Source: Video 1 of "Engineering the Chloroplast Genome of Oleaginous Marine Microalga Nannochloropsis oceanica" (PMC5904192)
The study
The authors test whether electroporation can deliver DNA into the chloroplast of Nannochloropsis oceanica, a marine microalga with cells about 2 µm across. Wild-type cells were pulsed with a linear cassette, pMEMc1, carrying a codon-optimised gfp gene between the alga's own plastid rbcL promoter and psbA terminator, flanked by chlL sequences for insertion into the chloroplast genome.

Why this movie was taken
It is part of the first check of the reporter cassette, in a liquid culture of pulsed cells without antibiotic selection. It appears to be epifluorescence microscopy, in a single panel. Green is the GFP channel (excitation 488 nm, emission 500–545 nm); red is the natural fluorescence of chlorophyll, which cells have without any transgene. The frames carry no clock or scale bar. Frame interval, time after the pulse, and whether the movie follows one field over time or moves through the sample or focus are not stated.

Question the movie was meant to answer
Is there GFP signal in the pulsed population, and if so, in which cells and how commonly?

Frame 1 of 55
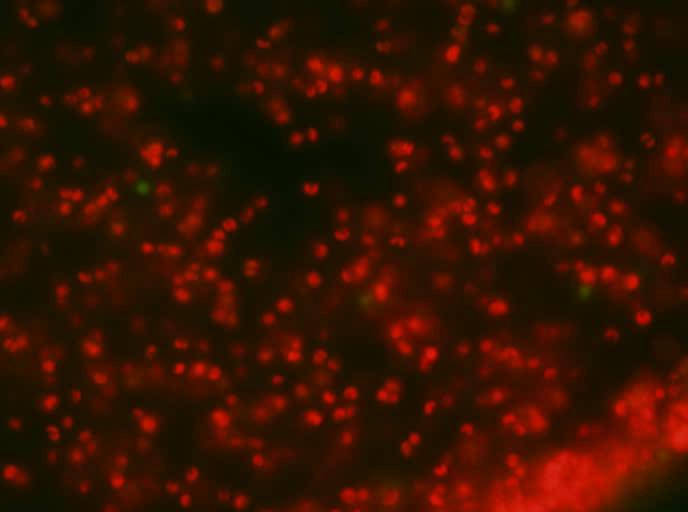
The pulsed *Nannochloropsis* population is mostly pigmented, and only a few cell-sized bodies give signal in the GFP channel. Each cell normally holds one chloroplast filling much of its volume; chlorophyll *a* in the thylakoids reveals it here as cups, crescents and paired lobes, the pairs being either a lobed plastid or a recently divided one. Hundreds of cells lie singly or in small groups, beside one dense aggregate. Their chlorophyll shows that pigment persists, but not that each cell survived the pulse.

The experiment asks whether DNA can cross the wall, the plasma membrane and the four membranes known to surround this plastid. Inside, the plastid's own polymerase and bacterial-type ribosomes should read *gfp* from the rbcL promoter, and the chlL flanks should allow homologous recombination. GFP made there should stay in the chloroplast, overlapping chlorophyll.

Instead, the clearest GFP-channel body, isolated among pigmented cells, and two fainter ones, each touching pigmented cells, show little chlorophyll of their own. They may be expressing cells whose plastids are dim or out of focus, but damaged, bleached cells with autofluorescence would look similar. Untransformed *N. oceanica* also has a red body, a globule outside the plastid that fluoresces at GFP settings (PMC11211512); at about 0.3 µm it is too small to explain a plastid-sized disc alone, but could add faint patches. Weak GFP could be hidden beneath strong chlorophyll. Candidates are therefore rare, and neither expression nor integration is established.

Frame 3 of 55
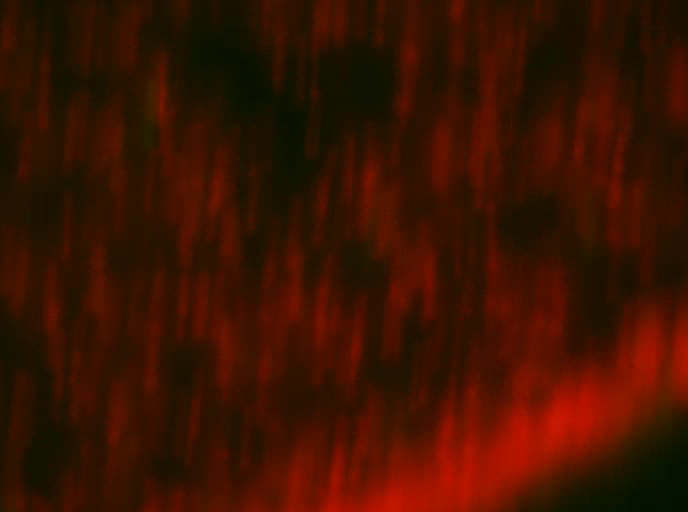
The algae are being carried passively, not swimming: *Nannochloropsis* has no flagella, and here single cells, clusters and even the dense aggregate are drawn out along nearly the same direction, first slightly and then strongly. Independently moving cells would scatter, so the likely cause is stage movement or bulk flow of the medium. The chloroplasts themselves have not stretched; each plastid's light is smeared along its path during exposure.

The clearest GFP-channel body lengthens alongside its pigmented neighbours and is then just traceable as a faint streak, so it probably lies in the sample rather than being a fixed camera or optical artefact. It could still be an expressing cell, a bleached cell or fluorescent debris. Its dimming, and the near disappearance of the fainter candidate, are explained by the smear and need not mean GFP loss. Mixing of its signal with a neighbour's chlorophyll streak cannot show plastid localisation, so the evidence for expression is unchanged.

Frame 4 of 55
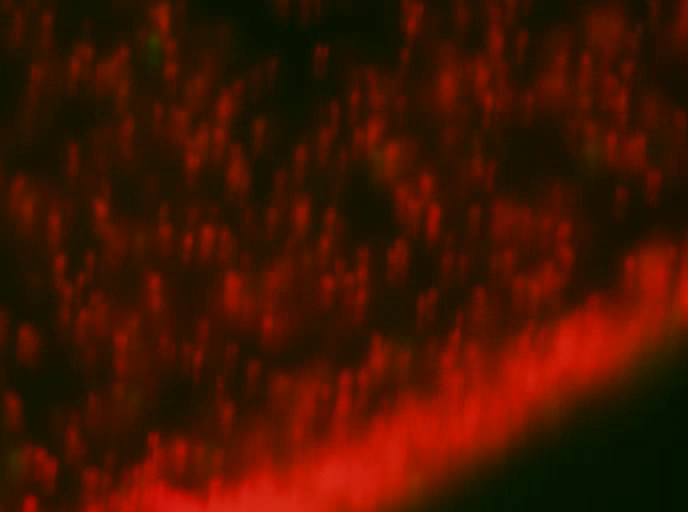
The cells and the dense band keep their arrangement as they shift together by a similar distance, which favours stage movement over flow; flowing medium would probably have sheared free cells past the band. As the smear shortens, individual plastids become distinguishable again, with chlorophyll still present, so the earlier dimming was not pigment loss.

The "aggregate" now looks more like a curved bank of cells bordering a space with almost no chlorophyll. These non-motile algae may have collected passively at the edge of a drop or bubble, though a large clump remains possible. Its strong signal probably reflects many overlapping chloroplasts rather than more chlorophyll per cell.

The clearest GFP-channel body reappears beside the same pigmented row, supporting a real object in the sample. A few fainter patches lie among other cells, too blurred to assign to any plastid. No distinct body stands out within the band, but overlapping chlorophyll could mask one. Candidates remain rare, and expression is still unproven.

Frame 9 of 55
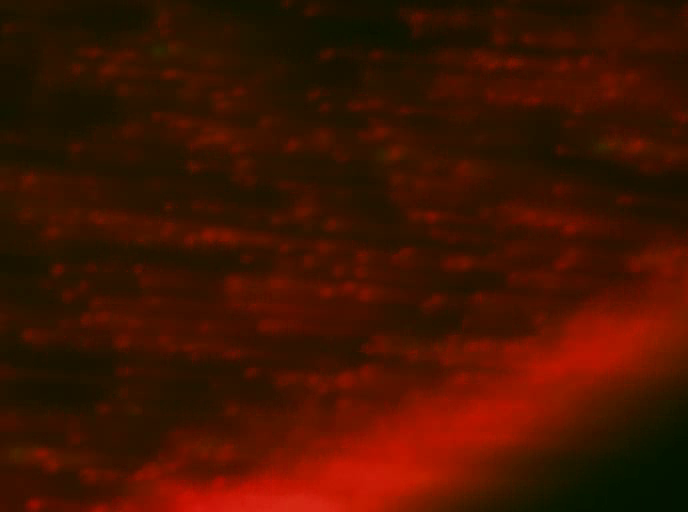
The algae come to rest and are then carried off nearly at right angles to the earlier shift, as expected of non-motile cells on a two-axis stage. While still, they keep the same neighbours with no obvious jostling, so many have probably settled, or the frames are close in time. The bank resolves into packed round cells, each with its own plastid, supporting crowding rather than extra pigment per cell.

The pause also sharpens the best GFP-channel candidate: a compact, cell-sized body that stays put but shows little chlorophyll, although adjacent plastids are in focus. That weakens the idea that its plastid is merely out of focus, leaving a bleached, autofluorescent cell or an expressing cell with little pigment. Several fainter patches lie beside pigmented cells and, correcting the last note, along the bank's outer edge. Candidates are still a handful among hundreds, and none clearly shows GFP filling a chlorophyll-rich plastid. Dimming in the final smear is not GFP or pigment loss.

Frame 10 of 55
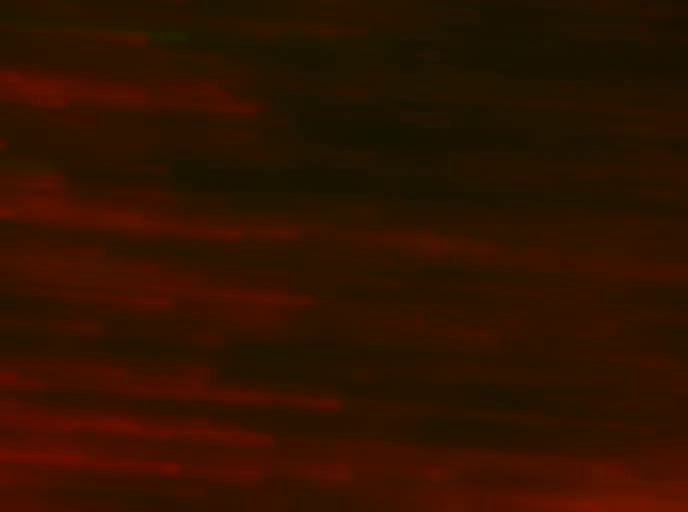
The algae show no visible response of their own here. These non-motile cells are being carried faster across the view, and their chloroplasts smear into long, nearly parallel chlorophyll streaks. Most of the crowded bank has left, with only a weak glow remaining along its side of the view, so the sudden fall in chlorophyll signal reflects fewer overlapping cells and light spread along their paths. Bleaching or lysis would not draw every plastid out in the same direction.

One GFP-channel streak travels with the cells and extends just past the end of a neighbouring chlorophyll streak, and a second is barely detectable. The clearer source is therefore probably an object in the sample with little chlorophyll of its own, like the earlier candidates, but it cannot be matched to any one of them. Fast transport hides weak GFP and blurs neighbouring cells together, so this interval cannot show how common expression is or whether any signal lies inside a plastid.

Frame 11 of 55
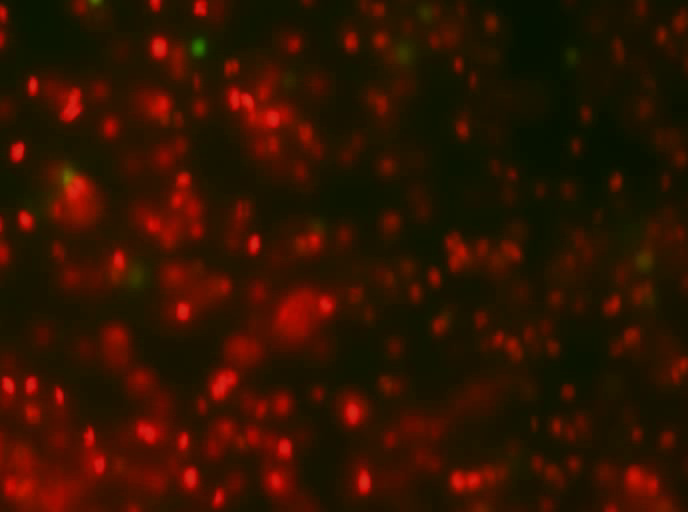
The pulsed algae have come almost to rest in what is probably a new part of the sample, and their chlorophyll again resolves into separate plastids, so the streaking reflected transport rather than lysis or bleaching. Many plastids share a slight stretch along one axis, probably residual smear rather than division. A few much broader, soft-edged chlorophyll bodies are likely clumps or cells above or below focus, although swollen cells cannot be excluded.

GFP-channel bodies appear here too: one compact and cell-sized, another cut off at the field's edge, and about eight fainter patches among well over a hundred pigmented cells. The compact one again has little chlorophyll. Another overlaps the rim of a broad pigmented body, which could be superposition. The patches lie on different sides of their nearest plastids, so a simple channel offset does not explain the separation. Such bodies therefore recur as a minority, but bleached, autofluorescent cells remain as plausible as plastid GFP expression.

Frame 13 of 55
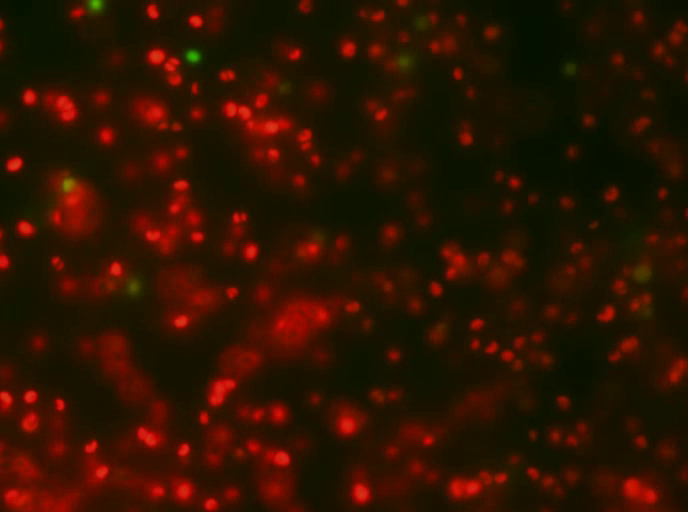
The algae have settled, and the same cells keep the same neighbours, so the sharpening reflects the end of transport rather than a cellular response. The shared stretch of their plastids disappears, confirming it was smear. Paired chlorophyll lobes now stand out, but at least one pair was already visible as twin streaks, so these are not divisions during the interval. The broad body near the centre gains a mottled texture, favouring a clump of small cells over one swollen cell; the one beside a GFP-channel body remains too diffuse to settle.

The compact GFP-channel body becomes crisp while nearby plastids are in focus, yet still shows almost no chlorophyll. The edge body is now clearer too. By contrast, the body on the clump's rim and several fainter patches carry signal in both channels. That could be GFP in a pigmented plastid, but superimposed neighbours or broad-spectrum autofluorescence from a degrading cell would look the same. Their brightening probably reflects less smear, not new GFP synthesis.

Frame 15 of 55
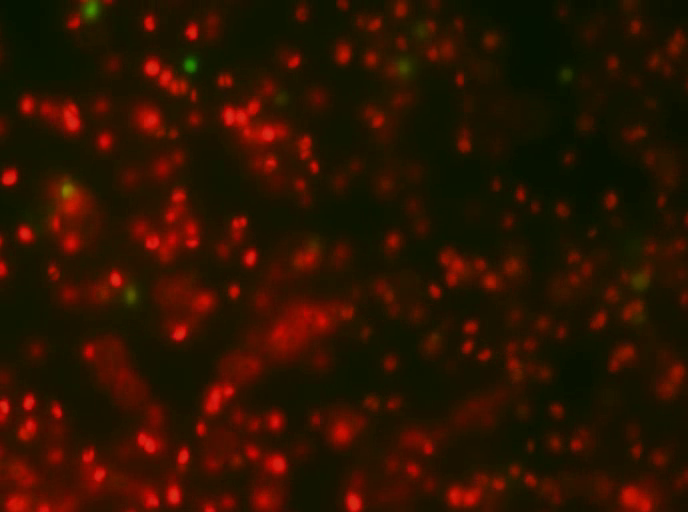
The algae are jostled by the medium and turn as they drift, so calling them all settled was premature. Most share a small displacement, but individual cells travel different distances and one near the centre hardly moves. With no flagella, this is probably Brownian motion plus residual flow. In the row beside the compact GFP-channel body, paired lobes change orientation, and elsewhere a crescent becomes more ring-like. A rotating cell would show its cup-shaped plastid from new angles, so these changes do not indicate division.

The diffuse body on the left now shows a separate plastid at its lower end, which favours a clump of small cells over one swollen cell. The GFP-channel body on its rim keeps its place and its mixed signal. That makes a chance overlap with a freely drifting cell less likely, but overlap within the clump or autofluorescence remains possible.

The compact body still lacks clear chlorophyll as it drifts. No new candidate appears, and expression remains unproven.

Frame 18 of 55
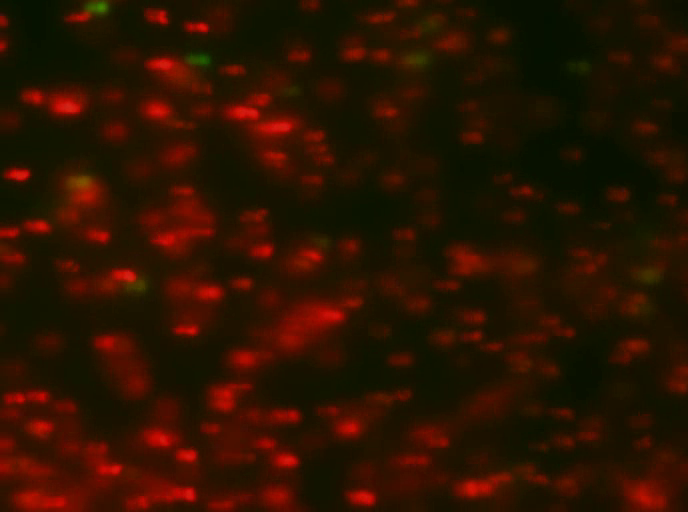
The algae keep turning passively in the medium before bulk transport resumes. In the row beside the compact GFP-channel body, the plastid at the far end stays sharp while its two neighbours, closer to that body, blur progressively into a glow. Those members are probably leaving the focal plane as a loosely joined chain tilts, and this local blurring is not bleaching. The compact body and a small plastid just beyond the blurred end remain crisp in their own places, and the compact body is almost without chlorophyll signal, so it need not belong to that chain.

Another candidate, low on the left, becomes rounder and clearer beside a bright pigmented cell. The two shift together and their spacing narrows slightly, so they may be attached, perhaps as neighbours in a small clump, though two drifting cells could also approach by chance. This body carries signal in both channels while standing apart from its neighbour's plastid, so spillover from that neighbour is a less likely explanation. GFP in a weakly pigmented plastid and broad autofluorescence from a degrading cell remain possible.

All cells and candidates then smear along one direction, consistent with renewed stage movement, so their dimming says nothing about expression.

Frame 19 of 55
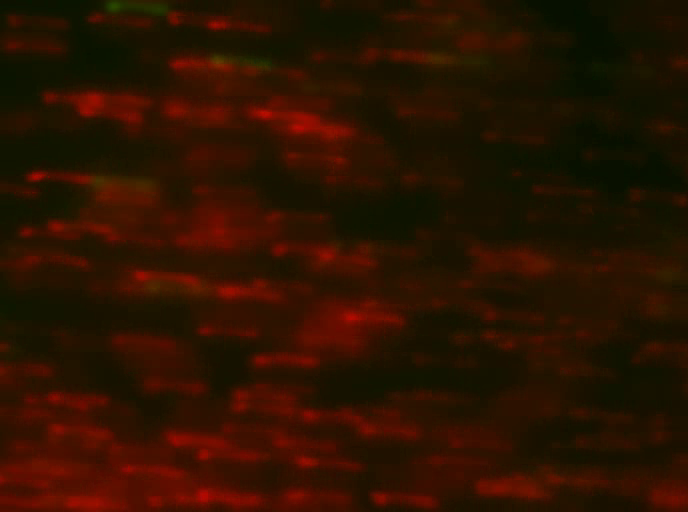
The algae are carried sideways together and show no visible response of their own. Plastids, clumps and GFP-channel bodies all draw out into nearly parallel streaks of similar length while keeping their order. The jostling seen earlier moved cells by different amounts, so this shared path again points to stage movement. Many chlorophyll streaks have a brighter starting end, and some are bright at both ends. This probably means uneven speed during the exposure, not two plastids per cell.

At least four GFP-channel bodies, including the compact one and the one on the clump's rim, travel with the cells, supporting real objects in the sample. Several of their streaks now meet or overlap a neighbour's chlorophyll streak, but these were separate bodies before the movement, so the overlap is not evidence of GFP in a plastid. The low-left body stays alongside its pigmented partner, but so does every other pair, so attachment gains no support. The faintest candidates nearly vanish through smear, leaving the evidence for expression unchanged.

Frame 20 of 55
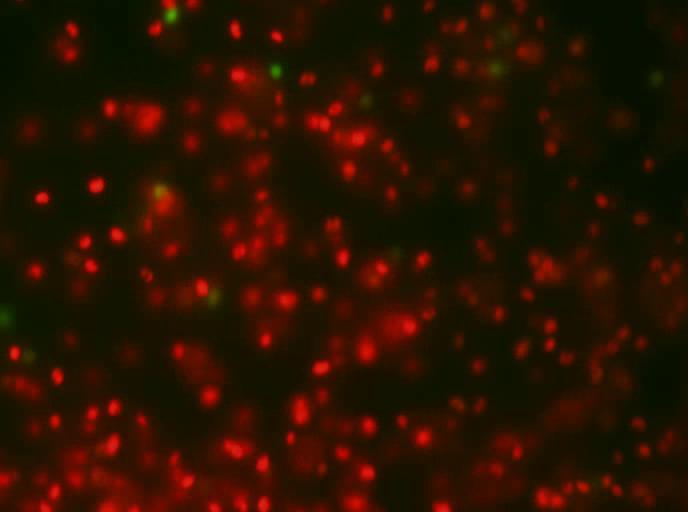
The algae stop again with their neighbourhoods largely intact, and chlorophyll returns to compact plastids, so transport has caused no visible lysis. A slower change runs beneath it: over the same cells, mean chlorophyll signal is about an eighth lower than on arrival in this area, while the GFP channel's background is nearly unchanged. Gradual photobleaching under the excitation light would fit, although shifts in depth may contribute. Several streaks that were bright at both ends shrink to single plastids, which supports uneven speed during the exposure rather than paired chloroplasts.

Clearer focus also separates some mixed signals. The body on the clump's rim now sits mostly beside a bright plastid and overlaps only its edge, so at least part of its chlorophyll signal probably comes from that neighbour. This weakens, without excluding, GFP inside a pigmented plastid. The low-left body remains paired with its pigmented partner but distinct from that plastid.

The compact body and a second bright one, touching pigmented cells, show little chlorophyll of their own. More candidates appear at the left margin, probably carried into view. With the faint patches, roughly ten lie among a couple of hundred pigmented cells: still a minority, with bleached, autofluorescent cells as plausible as expressing ones.

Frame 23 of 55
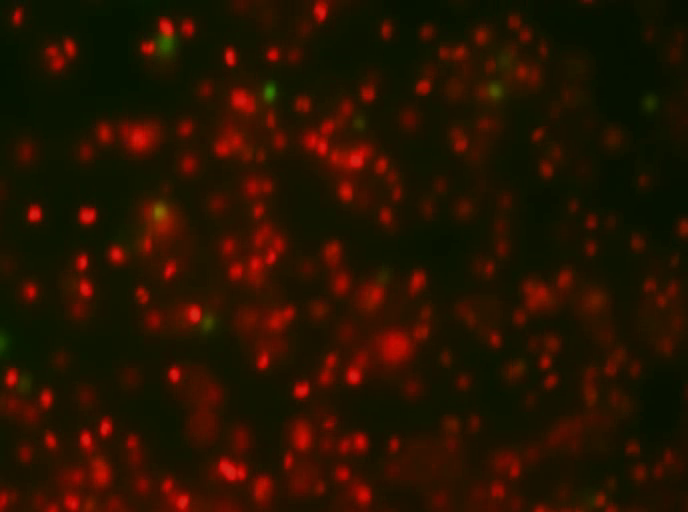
The algae are shifted a short way together, but individual cells again travel different distances and several plastids trade sharpness: one trio resolves while other plastids soften into glow. Passive movement through the focal plane, perhaps with slight refocusing, is more likely than a cellular response. At the sharpest moment some plastids appear as rings or paired lobes, probably the same cup or lobed plastid seen from different angles.

On the clump's rim, the neighbouring plastid blurs, yet the GFP-channel body keeps its mixed signal. The chlorophyll there is still no stronger than in the adjoining clump and forms no separate disc, so the blurred neighbour and clump glow may supply most of it. The low-left body and its pigmented partner move somewhat farther than the rim body at nearly steady spacing, but that spacing had narrowed by about a quarter between frames 15 and 20, so attachment gains little support.

The second bright body spreads and dims while adjacent plastids stay sharp, so it has probably left focus rather than lost GFP. The compact body still lacks clear chlorophyll, and candidates remain few.

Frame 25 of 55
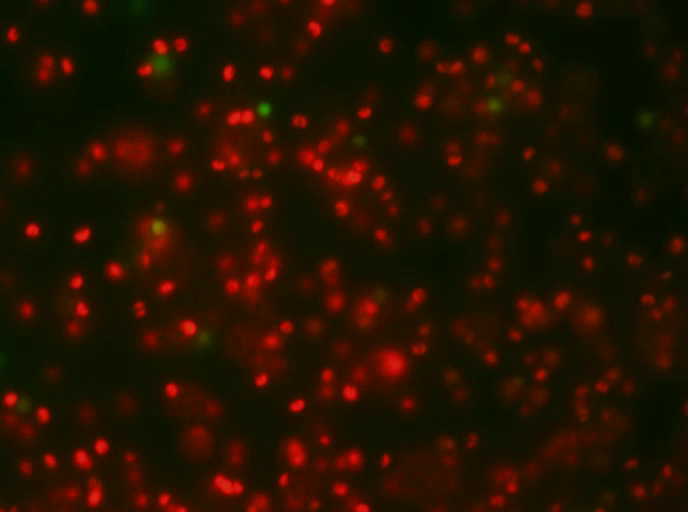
The algae are carried a short way in the same direction and slow to near rest, again as passengers. Plastids that shared a slight stretch become round or resolve into crescents and paired lobes, so the stretch was smear and the lobes are revealed shapes rather than new divisions. Cells and candidates move by similar distances, so the low-left pair's constant spacing adds little evidence for attachment.

The compact body becomes a crisp, round, cell-sized disc with almost no chlorophyll, next to a sharp pair of pigmented lobes. That fits a whole cell better than irregular debris, but a bleached cell would look the same. The rim body also tightens into a disc in the GFP channel, but chlorophyll at its place stays spread well beyond that disc and is only slightly stronger than in the adjoining clump. A little may be its own, as GFP in a pigmented plastid or broad autofluorescence would give, but clump glow could supply most of it.

The second bright body and the low-left one stay diffuse beside sharp plastids, so they probably lie at another depth. The left-edge body is nearly out of view as a faint one enters at the top; candidates remain few.

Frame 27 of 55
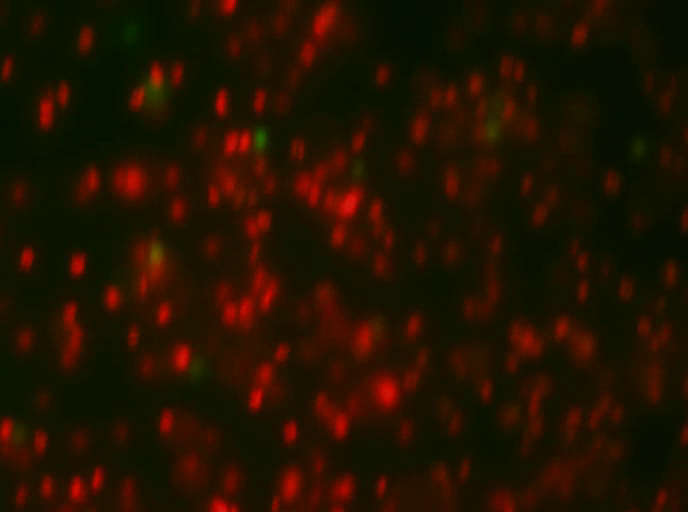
The algae are again carried as passengers, slowly at first and then faster, so their plastids stretch along a common path by smear and not by growth or division. Most cells and GFP-channel bodies travel similar distances, as under stage movement, but in one small central group a cell lags while the one behind it closes the gap. Loose cells therefore probably also drift in the medium. Two pigmented cells nearby merge into a glow while the broad chlorophyll body on the left becomes brighter and more compact, suggesting shifts in depth or orientation and not pigment loss or gain.

The compact body moves with its pigmented neighbours and still adds almost no chlorophyll. The rim body keeps its mixed signal as it smears, but smear blends it further with the clump's chlorophyll glow, so this cannot show whether one object carries both signals. The second bright body overlaps neighbouring plastids only as a blur, so this is not evidence of plastid GFP. The left-edge body has left view; no new clear candidate appears.

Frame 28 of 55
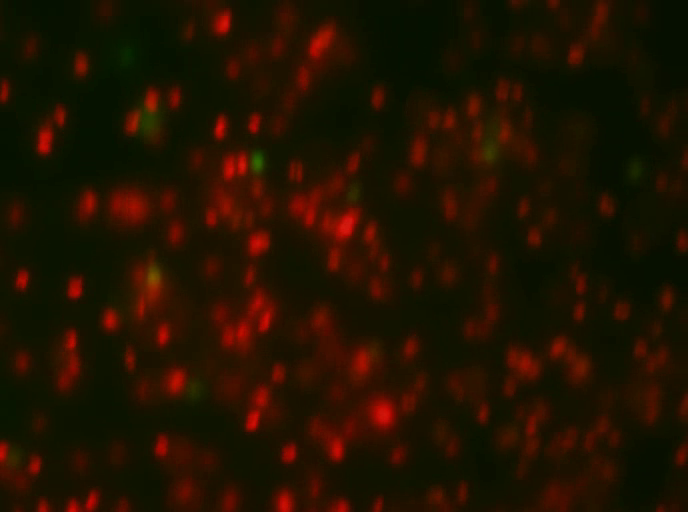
The algae are still carried as passengers: pigmented cells and GFP-channel bodies travel a similar distance along the same path, and their plastids keep a similar shared smear, as expected under continuing stage movement. Small local differences again suggest that some cells turn or drift in the medium.

Near the field's centre, two adjoining plastids close into one broad body, probably because one cell swings partly in front of the other; cells do not normally fuse this way. The broad chlorophyll body on the left, compact a moment ago, spreads crosswise to the travel and looks lobed. Smear cannot widen it in that direction, so it is more likely a few clumped cells turning than one swollen cell, though a focus change may contribute.

The compact body still shows almost no chlorophyll, and the rim body keeps its mixed signal. The second bright body remains a blur among its pigmented neighbours. No clear new candidate appears, so the evidence for plastid GFP is unchanged.

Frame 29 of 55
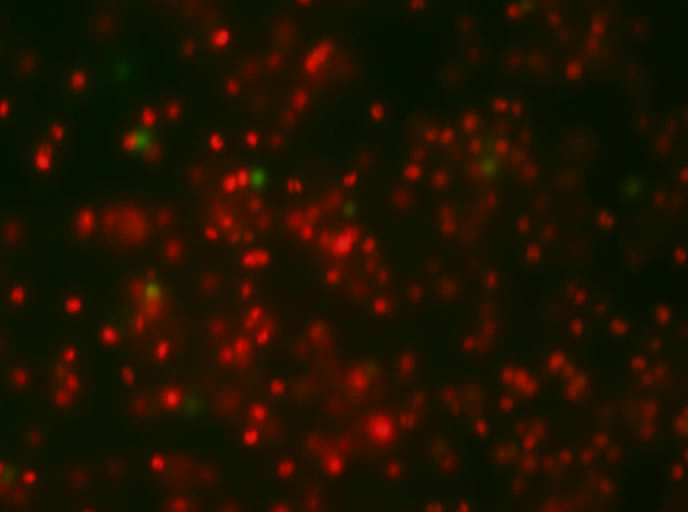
The algae slow as they are carried a little farther along the same path, and their stretched plastids return to compact discs and lobes, so this is smear ending and not cells rounding up. Near the centre, the broad body that seemed to form from two plastids opens into two lobes side by side. That reversal argues against fusion and fits two touching cells turning, though a lobed or recently divided plastid seen from a new angle remains possible.

The second bright GFP-channel body tightens and brightens beside a sharp plastid, still with little chlorophyll of its own. Better focus and less smear explain this without new GFP synthesis, and support the view that its earlier dimming was not GFP loss. The compact body is again round and almost without chlorophyll. The rim body keeps its mixed signal, with a mainly chlorophyll glow just below it, so a neighbour may still contribute. The low-left body now lies about two-fifths farther from its pigmented partner than in frame 25, which argues against firm attachment. A faint patch appears at the top edge beside a pigmented cell; candidates remain few and expression unproven.

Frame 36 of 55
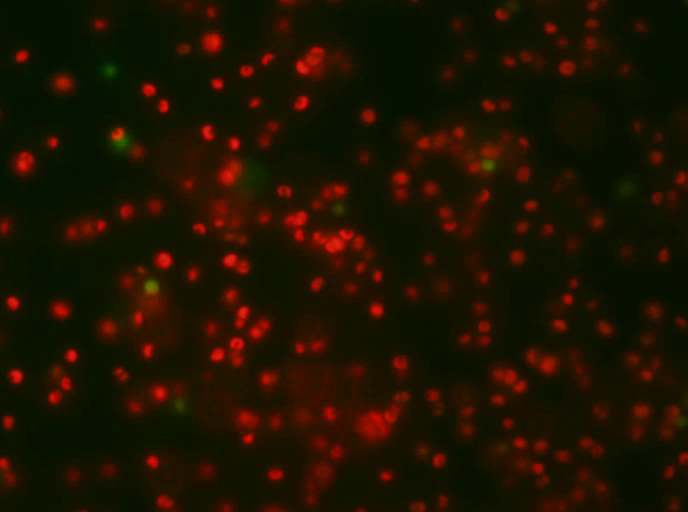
The algae occupy several depths, and the view now passes from one layer to another and back past the first. Most plastids blur while a different row of cells sharpens, then dozens become crisp rings and lobes. This is refocusing, not bleaching and recovery. The broad chlorophyll body on the left resolves into a row of small cells, so it was not one swollen cell.

The compact body is sharpest and brightest in the first layer, still almost without chlorophyll, then spreads into a faint disc; its dimming is not GFP loss. The second bright body sharpens with it but is diffuse when the overlapping plastid is crisp, so those two are at different depths.

The rim body does the reverse: it is a crisp disc with mixed signal in the last layer, but a sharp plastid lies almost directly behind it in the first. That plastid's blurred light could therefore supply much of the chlorophyll that has seemed to belong to the body. GFP in a pigmented plastid and broad autofluorescence both remain possible.

